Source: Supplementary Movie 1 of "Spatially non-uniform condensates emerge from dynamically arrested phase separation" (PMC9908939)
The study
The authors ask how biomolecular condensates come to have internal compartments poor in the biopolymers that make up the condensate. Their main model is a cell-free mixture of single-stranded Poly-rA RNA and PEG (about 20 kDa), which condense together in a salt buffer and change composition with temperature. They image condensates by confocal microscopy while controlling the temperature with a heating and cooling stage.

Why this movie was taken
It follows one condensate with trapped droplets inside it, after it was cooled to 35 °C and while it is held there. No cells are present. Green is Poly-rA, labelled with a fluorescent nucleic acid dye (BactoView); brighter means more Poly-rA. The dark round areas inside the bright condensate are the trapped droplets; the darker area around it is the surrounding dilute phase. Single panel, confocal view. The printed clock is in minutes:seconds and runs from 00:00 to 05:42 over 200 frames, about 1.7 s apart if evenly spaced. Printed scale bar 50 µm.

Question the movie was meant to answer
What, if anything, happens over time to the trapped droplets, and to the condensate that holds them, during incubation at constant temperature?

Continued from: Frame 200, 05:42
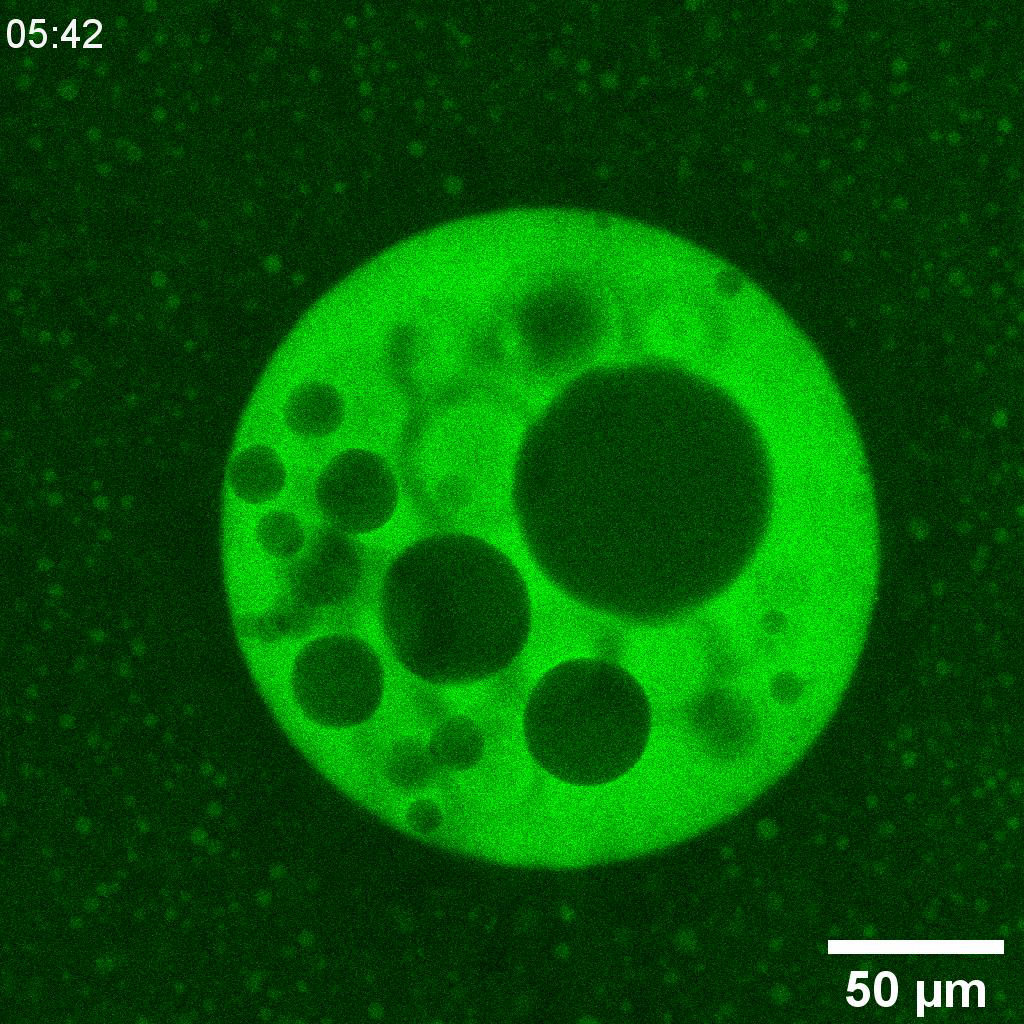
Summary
Poly-rA and PEG form a liquid condensate, about 192 µm across, in an RNA-poor dilute phase. Cooling probably supersaturated it faster than it could exchange material with its surroundings, so RNA-poor liquid separated inside; the movie starts after that step. A related poly-rA system behaves this way because RNA diffuses slowly in the dense phase, about 0.1 µm² per second [PMC13159163]. At 35 °C the trapped droplets coarsen. From 00:05 to about 01:55 neighbours fuse often, and interfacial tension rounds each pair within seconds. Droplets also fuse with the outside: cavities, bays or notches open to the dilute phase are caught from 00:41 to 05:07 and flatten within seconds. After 02:00 internal fusion is less frequent, and thin Poly-rA-rich films between neighbours probably set the waiting time. Large mergers still come abruptly, at 03:57 (producing a droplet of about 73 µm) and near 04:35 (about 42 µm). The condensate deforms briefly and recovers, but its section slowly shrinks from about 195 µm around 01:00 to 186 µm. Some 60 to 70 resolved droplets in the section become about 15, and the Poly-rA-rich phase becomes more continuous at nearly unchanged peak brightness.

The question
The trapped droplets fuse with each other and with the surrounding dilute phase, leaving fewer, larger ones in a nearly round liquid body. The movie answers clearly for fusion: necks, waisted ovals and rounding appear at 00:05–00:12, 01:55–02:02 and 04:35–04:48. It also answers clearly for escape, because openings, dents or closing bays are caught at 00:41, 01:46, 01:51, 02:27, 03:05, 03:16, 03:22, 03:31, 04:28 and 05:07; other marginal losses (00:44, 03:38, 05:38) are inferred. One plane cannot give total trapped volume. The visible escapes hold under 2% of the condensate's volume, too little for a 4–5% loss of diameter if it is roughly spherical. Escapes above and below the plane probably explain much of the rest, with a shifted plane or slow expulsion of solvent as alternatives. The endpoint is unseen, because large droplets remain trapped at 05:42.

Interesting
First, elongation decays with time constants of about 3 to 5 s in droplets of 17 to 36 µm radius. This suggests a capillary velocity (tension over viscosity) of several µm per second; I am moderately sure of the order of magnitude. Time rose less than radius, which out-of-plane shape or viscoelasticity could cause; in other condensates shear relaxation changes fusion times [PMC8514506]. Volumetric recordings and bead tracking would test it.

Second, the fine Poly-rA-rich specks in the surroundings fall to about half their number, and the dilute background dims by about a fifth, while the condensate does not dim. The specks may fuse, settle out of the plane or be taken up; bleaching alone is unlikely to remove them. Z-stacks of the surroundings, with and without a nearby condensate, would separate these. Small droplets that appear in the condensate's droplet-poor zone mostly sharpen at constant diameter, which favours drift from depth over new nucleation.

Third, the small droplets stay crowded on one flank while the other coarsens early. Uneven cooling, uneven composition before cooling, or buoyant sorting in a tilted chamber could cause this. The asymmetry is certain; its cause is not. Comparing many condensates, reversing the thermal gradient and tilting the stage would test it.

